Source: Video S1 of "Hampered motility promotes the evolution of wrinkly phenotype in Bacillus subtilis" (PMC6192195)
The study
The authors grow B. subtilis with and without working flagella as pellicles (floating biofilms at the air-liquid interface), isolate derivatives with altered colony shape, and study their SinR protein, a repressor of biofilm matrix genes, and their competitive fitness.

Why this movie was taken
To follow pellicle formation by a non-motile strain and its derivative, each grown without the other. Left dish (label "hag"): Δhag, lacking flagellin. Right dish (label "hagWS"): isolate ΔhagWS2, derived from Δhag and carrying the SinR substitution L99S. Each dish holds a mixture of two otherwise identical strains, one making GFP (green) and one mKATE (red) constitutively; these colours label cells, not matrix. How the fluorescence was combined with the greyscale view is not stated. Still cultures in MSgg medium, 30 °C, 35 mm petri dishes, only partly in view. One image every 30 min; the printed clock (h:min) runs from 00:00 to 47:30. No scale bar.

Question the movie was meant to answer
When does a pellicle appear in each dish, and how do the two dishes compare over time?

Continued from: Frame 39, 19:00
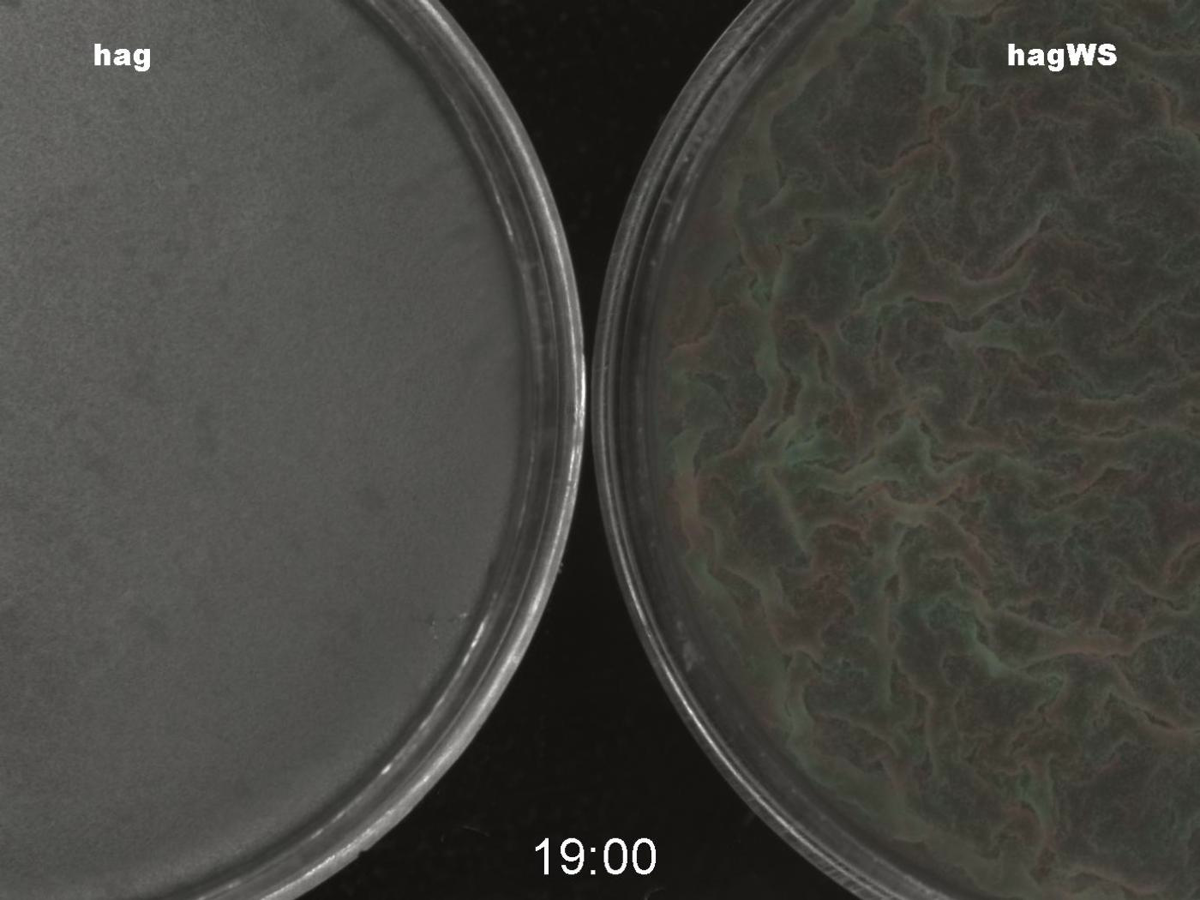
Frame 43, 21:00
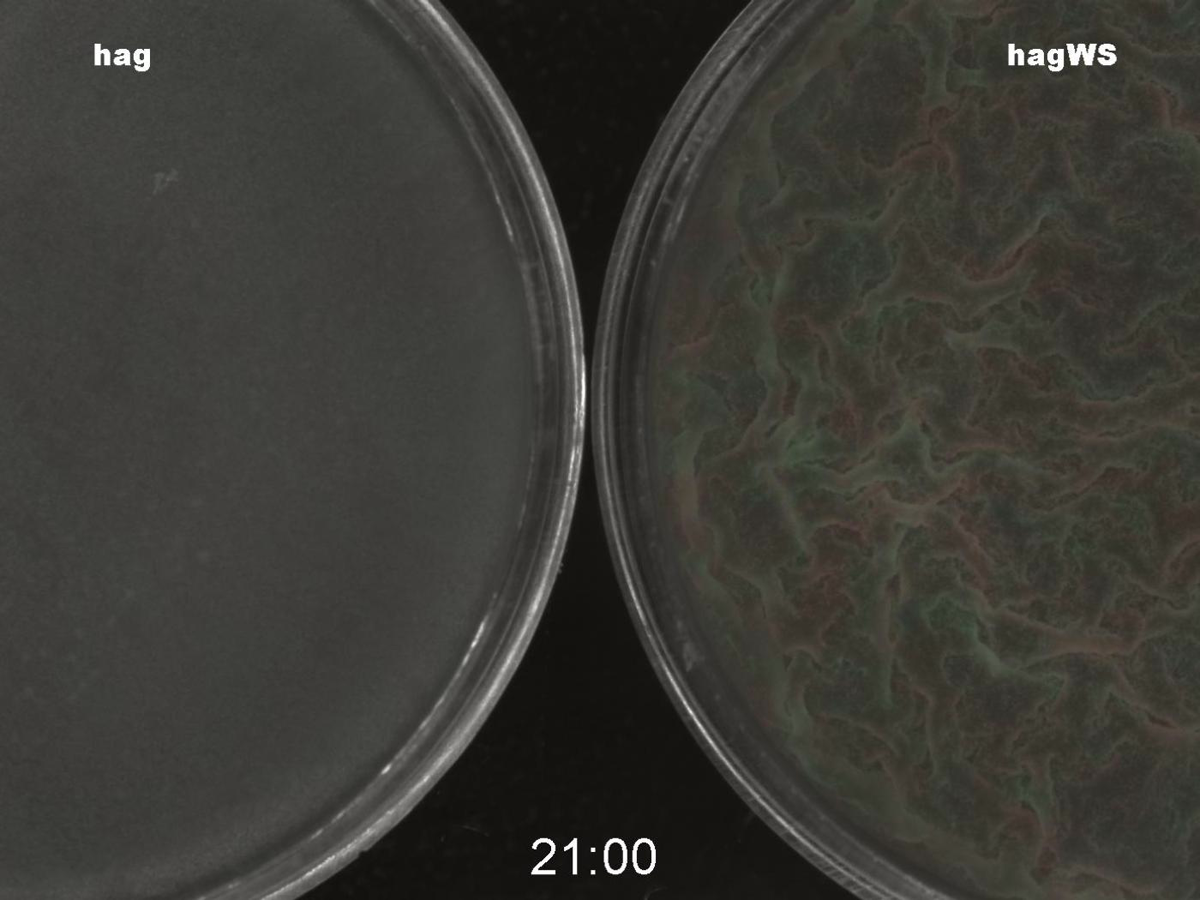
The hag pellicle is maturing but has not yet buckled, and the still-flat sheet slides as a connected film. Until about 20:00 its inner part moves roughly 0.7 mm away from the near wall, while film closer to the wall moves much less; it then almost stops. Uneven growth, or tension and compression passing through a coherent sheet, would do this, so the cells are already bound together but not locked in place. The ragged patch that was dark at closure travels with the film and by 19:30 is paler than its surroundings. It therefore looks like a lasting local defect, around which the normal film has darkened.

The sheet keeps dimming through 21:00, increasingly slowly, while its grain softens and the other dark patches blend in. Cells are probably still dividing and secreting matrix, filling thin areas and altering the film's surface, perhaps with a BslA coat. The fine mesh noted at 19:00 fades instead of deepening, so it was probably not early buckling. Faint, broad GFP and mKATE tints may be emerging, but are near the detection limit.

Hag is now about 2.5 to 3 h past closure, whereas hagWS took about 4 h to wrinkle, so a flat sheet does not yet mean weaker matrix. The hagWS folds hold their pattern, and mKATE patches along them strengthen modestly, consistent with reporter accumulation or local growth with little mixing.

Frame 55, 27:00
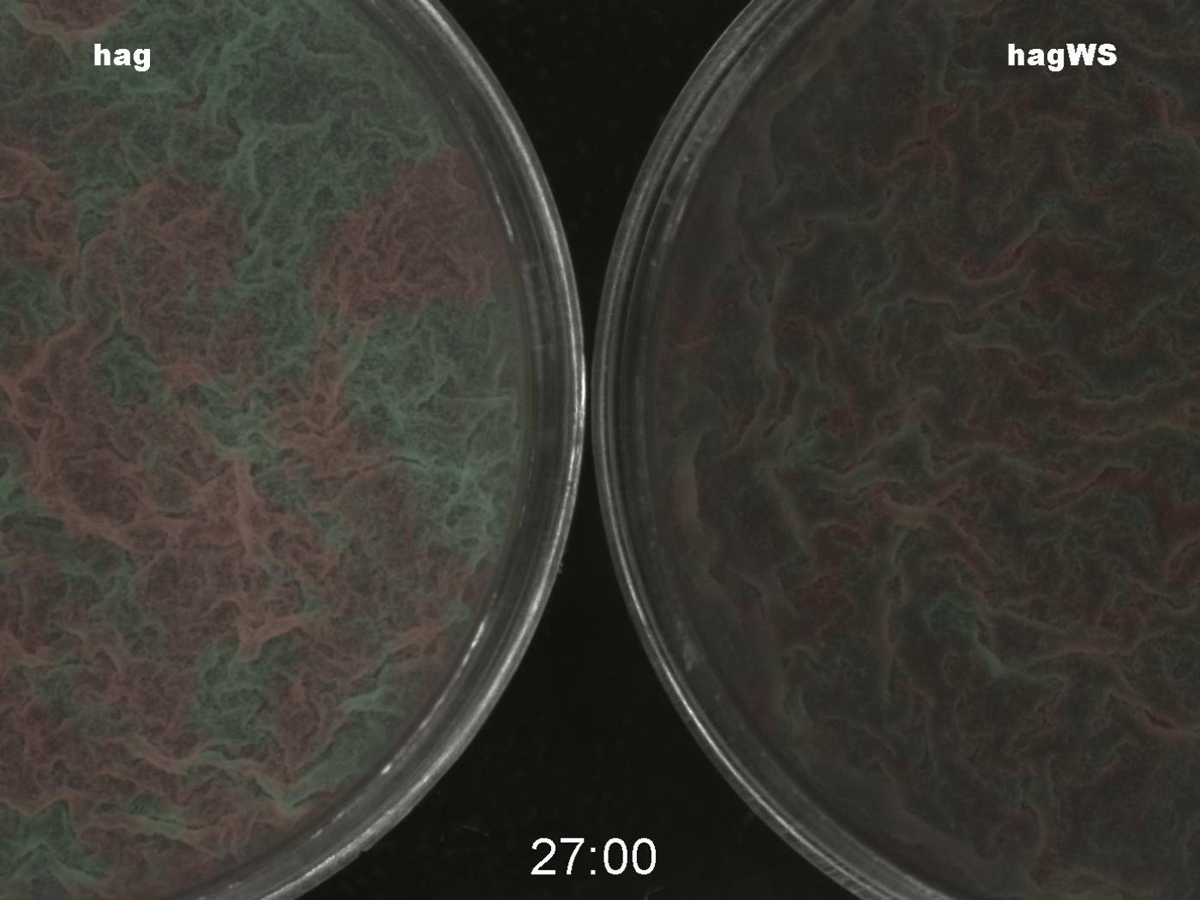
The hag pellicle now buckles too, as growth and matrix swelling in a wall-confined sheet push it past its mechanical threshold. It is still almost flat at 22:00, carries fine wrinkles by 22:30 and across the dish by 23:00, then deepens and thickens them until about 25:30. While they form, the sheet slides again, by up to about 0.6 mm, and then holds, so folding takes up expansion that first pushed the film sideways. Wrinkling starts about 4.5 h after closure, against about 4 h in hagWS, so wild-type SinR seems mainly to delay the start of the pellicle, not its later maturation.

GFP and mKATE cells strengthen in broad, coherent territories that move with the sheet. Some are several millimetres across, and the pattern is nearly twice as coarse as in hagWS. This suggests that rather few founding lineages spread across the surface, with little mixing.

The hagWS folds persist, but the sheet dims and GFP falls after about 23:00, while mKATE in its patches hardly changes. A general loss of cells is therefore unlikely. Nutrient depletion, slowing expression, or a change that affects GFP more than mKATE could explain this, although rescaled fluorescence cannot be excluded.

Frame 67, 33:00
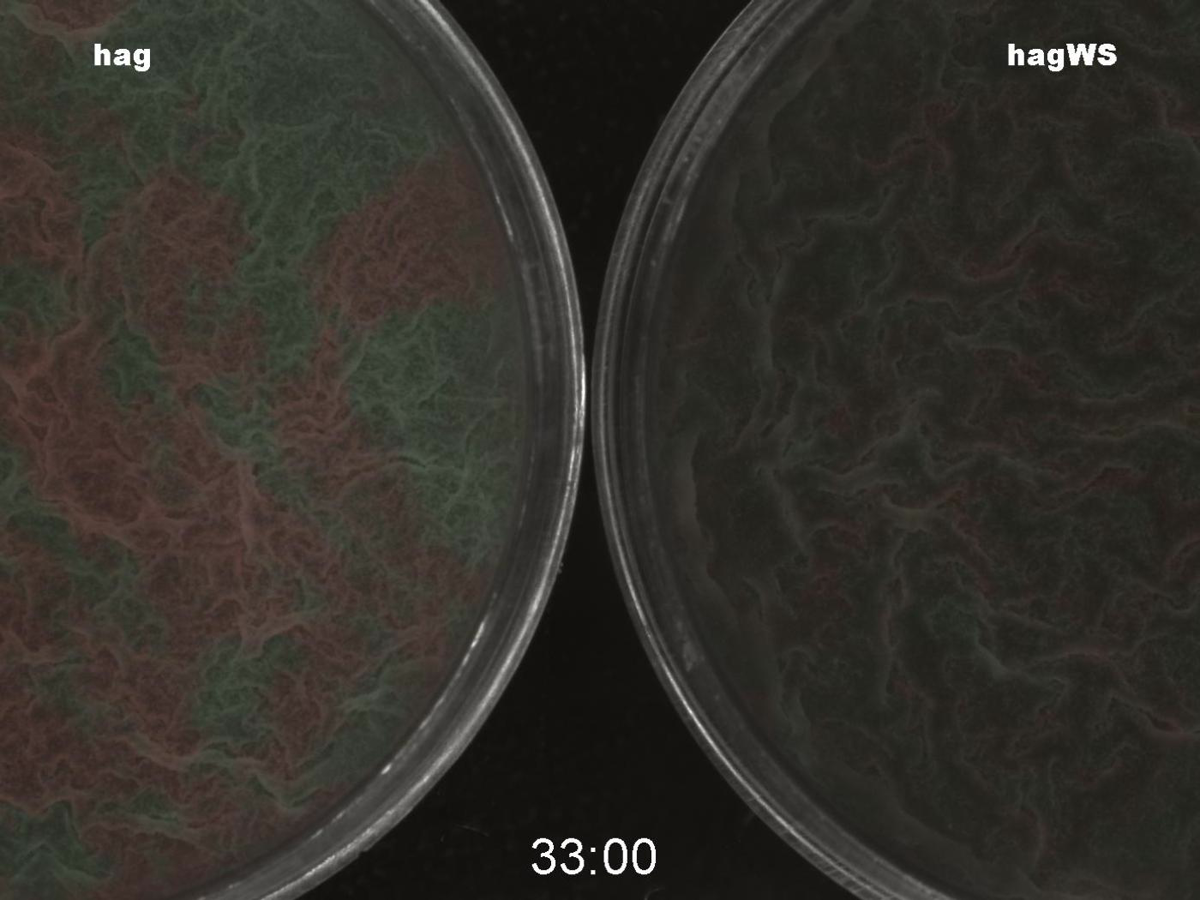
The hag pellicle has passed from building to a stationary, mature phase, and the older hagWS pellicle is further along the same path. Neither sheet adds many new wrinkles. The main hag folds and the borders between GFP and mKATE territories stay almost where they were, so matrix now locks cells in place and neither strain visibly displaces the other.

The hag sheet dims gradually while the dish walls keep their brightness, so the lighting is not the cause. Most of this is loss of scattered light: mKATE signal still rises until about 29:30 and is nearly as strong at 33:00, while GFP slips only modestly. In hagWS both reporters decline, mKATE only from about 27:00, until many folds look nearly grey. As the folds persist, this probably reflects nutrient-limited cells slowing synthesis, sporulating or lysing rather than the sheet breaking up, though a changing surface could also reduce scattered light. The two dishes do not dim in step, and hag mKATE holds while hagWS mKATE falls, so one shared display rescaling is an unlikely cause.

Near the wall, some hagWS folds look more sharply edged, possibly from slight relaxation or drying.

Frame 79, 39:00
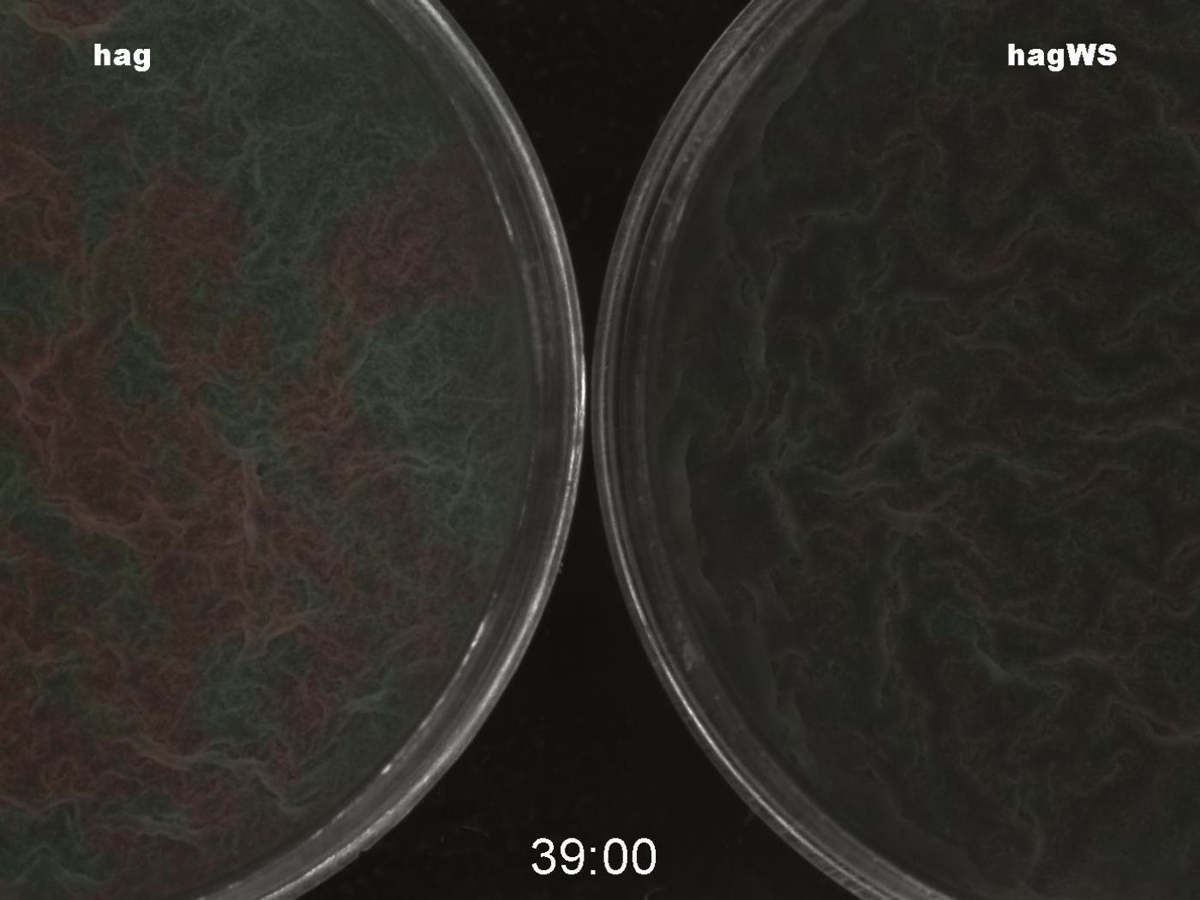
Both pellicles are ageing in place: their matrix scaffold outlasts the cells' fluorescence. In hag, mKATE territories now fade steadily along with GFP, most clearly toward the wall, yet their borders and the main folds barely move. Neither strain therefore visibly displaces the other, and I see no sign of cells leaving in large numbers. The hagWS sheet, already nearly grey, loses most of its remaining mKATE patches while its large folds persist.

GFP and mKATE are usually stable proteins, so slower synthesis alone, without growth to dilute them, would not readily cause this loss. Proteolysis, lysis or sporulation probably contributes; light-absorbing pigment or bleaching from repeated imaging could too.

Close to the wall, the hagWS film looks smoother and darker between sharply edged folds, probably as compression relaxes or the film thins or sags. The sheet stays continuous, so hagWS's earlier start has brought earlier ageing but no visible collapse.

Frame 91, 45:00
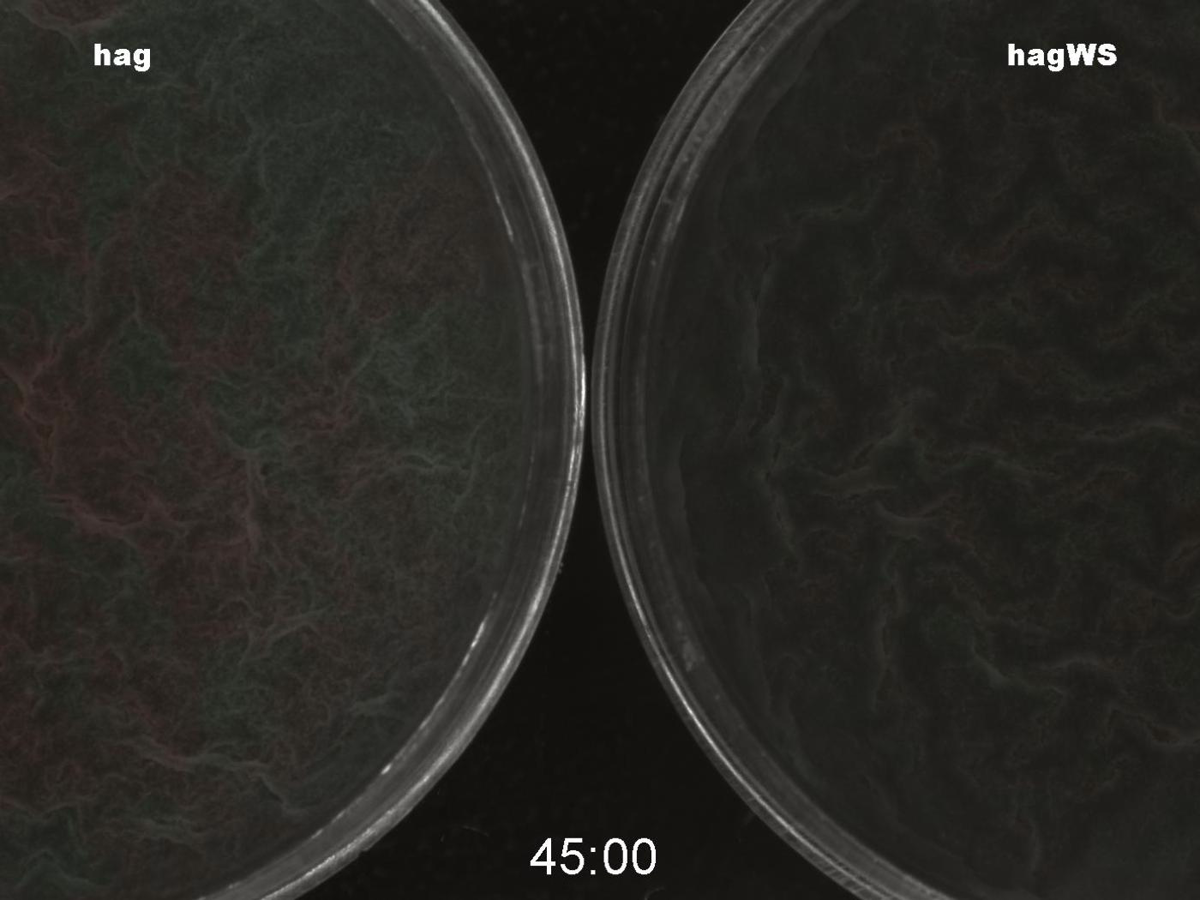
Both pellicles have outlived most of their visible reporter signal, and hag is following hagWS into the same faded state. In hag, GFP and mKATE decline steadily. The mKATE territory nearest the wall is almost grey by 45:00, while those farther in remain faintly visible. Their borders blur by losing contrast rather than by shifting against each other, so matrix still holds the sheet together and neither strain visibly invades the other.

Both sheets do creep slowly outward toward the dish walls, by about 0.1 to 0.2 mm over these 6 h. The hagWS film spreads radially, as a slackening sheet would if it relaxed, or if its wall-bound rim were pulled on as liquid evaporates beneath. Close to the wall, some sharp hagWS fold edges soften, which fits slackening or thinning, but the sheet, now almost without reporter signal, keeps its large folds and has not visibly broken up.

Both dishes were imaged for the same time, yet hagWS faded hours earlier. Bleaching alone therefore explains the loss poorly, though it could contribute once synthesis slows. Pellicle age fits better, probably through nutrient exhaustion followed by sporulation, lysis or proteolysis, or through pigment accumulation. None of these can be separated here.

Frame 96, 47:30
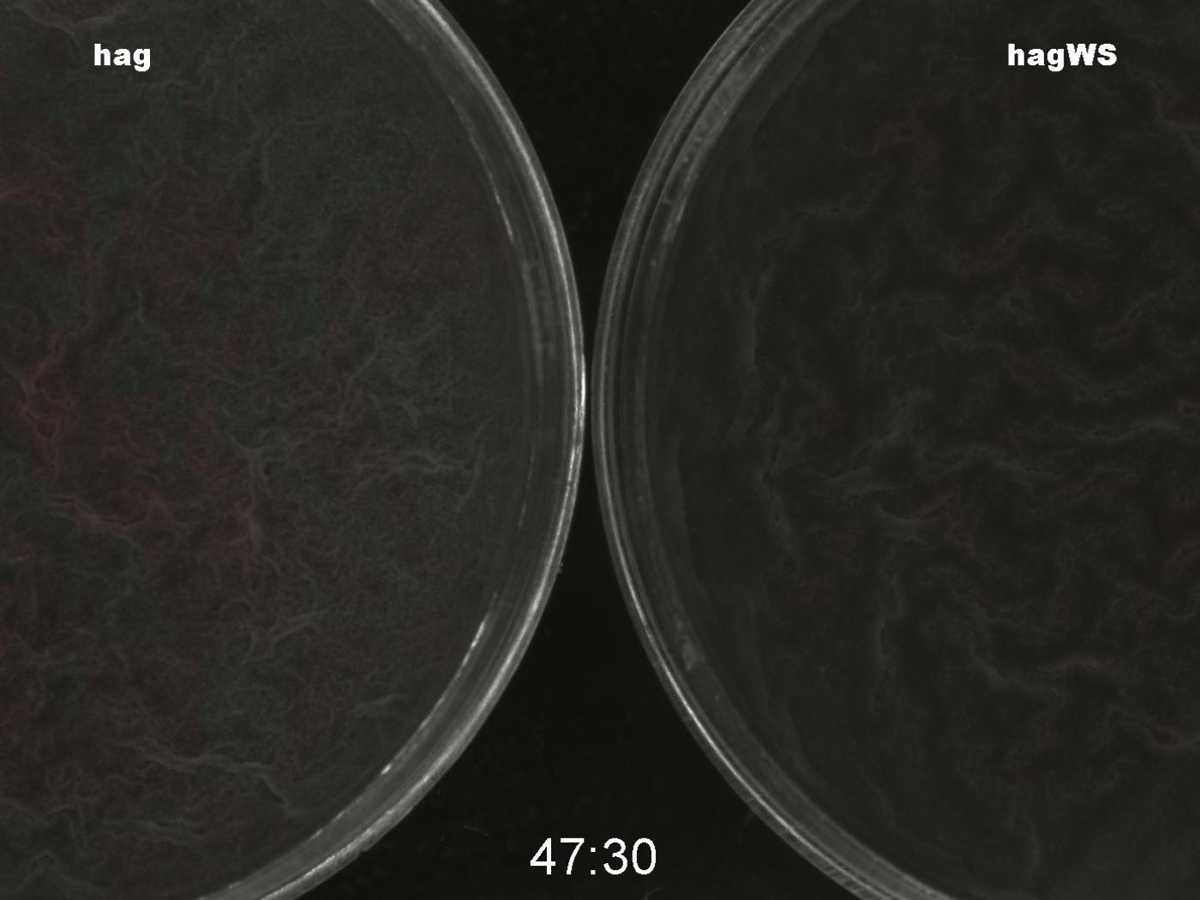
Both pellicles end the recording as intact, ageing sheets, with little change beyond further fading. In hag, GFP and mKATE decline slowly, and mKATE persists best along a few folds far from the wall, where stacked cells probably still add up to a detectable signal. The folds and what remains of the territories keep their pattern, still creeping slightly toward the walls; since 27:00 the largest shifts, about 0.5 mm, add up without tearing either sheet. In hagWS the reporters are almost gone, and a few folds near the wall soften further, probably as the film slackens.

Overall, hagWS began roughening the surface about 9 h before hag and closed its sheet about 8.5 h earlier, yet both wrinkled about 4 to 4.5 h after closing. Flagella are thus dispensable for a pellicle, and L99S probably advances its start by loosening matrix repression, though clumps in the inoculum may have helped. The broader, more widely spaced hagWS folds could mean a thicker or stiffer sheet, but matrix was not measured, and one dish per strain cannot show variability.

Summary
Pellicle cells grow at the oxygen-rich surface, held together by matrix whose genes SinR represses. Both strains here lack flagellin, so their cells must have reached the surface without swimming. The hagWS cells grew as clumps, visible faintly at 00:00 and strongly by 05:30, while hag cells clouded the liquid evenly. Material roughened the hagWS surface from about 05:30 to 06:30, formed a nearly continuous sheet by 09:30 to 10:00 and wrinkled from 13:30. The hag surface roughened at about 15:30, closed by 18:00 to 18:30 and wrinkled from about 22:30. Both sheets slid by up to about 1 mm before or during folding, so wrinkling probably reflects growth and matrix swelling in a sheet confined by the wall. L99S probably advances pellicle formation by weakening SinR repression; in other work the variant protein was undetectable and judged unstable (PMC6123443). Matrix was not labelled here. GFP and mKATE cells occupied small patches in hagWS and broad territories in hag, with little visible mixing. Both signals later faded: in hagWS GFP from about 23:00 and mKATE from about 27:00; in hag GFP modestly and mKATE hardly at all by 33:00, then both steadily. Most folds persisted to 47:30.

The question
A nearly continuous pellicle appears at about 09:30 to 10:00 in hagWS and 18:00 to 18:30 in hag, roughly 8.5 h later; roughening and wrinkling lag by about 9 h. By 05:30 hagWS is clumped and hag merely cloudy; at 19:00 hagWS is folded and hag still flat. At 33:00 both are wrinkled, with wider-spaced folds in hagWS and larger reporter territories in hag; by 47:30 both are faded but intact. The movie answers timing and order clearly for these two dishes, but closure times are approximate. It answers the cause only partly: the hagWS clumps present at the start may have given it an advantage, inoculum density is unknown, and each strain has one dish.

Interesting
1. Hag cells form broad single-reporter territories (33:00), hagWS cells small patches; the hag pattern is nearly twice as coarse. Few founders may have built the hag pellicle, perhaps even rare matrix-overproducing mutants. The size difference is clear, the cause a guess. Test: vary inoculum density and clumping, sequence *sinR* from separate territories, and image the surface from 14:00 to 18:00.

2. Both sheets wrinkled about 4 to 4.5 h after closing, despite very different starts, and both slid sideways as connected films first. SinR may set when a pellicle begins more than how compression builds. The sliding is clear; confidence in the SinR reading is moderate to low with one dish each. Test: replicate dishes, an inducible *sinI*, tracer particles on the film, and measurements of thickness and stiffness.

3. Reporter signal faded earlier in the older hagWS pellicle, although both dishes were imaged equally, and GFP there fell hours before mKATE, while the folds remained. Ageing cells may sporulate, lyse or degrade the reporters, or pigment may mask them. The fading is clear, the mechanism unknown. Test: spore and viable counts, a live/dead stain, reporter immunoblots, absorbance, and unexposed control dishes.

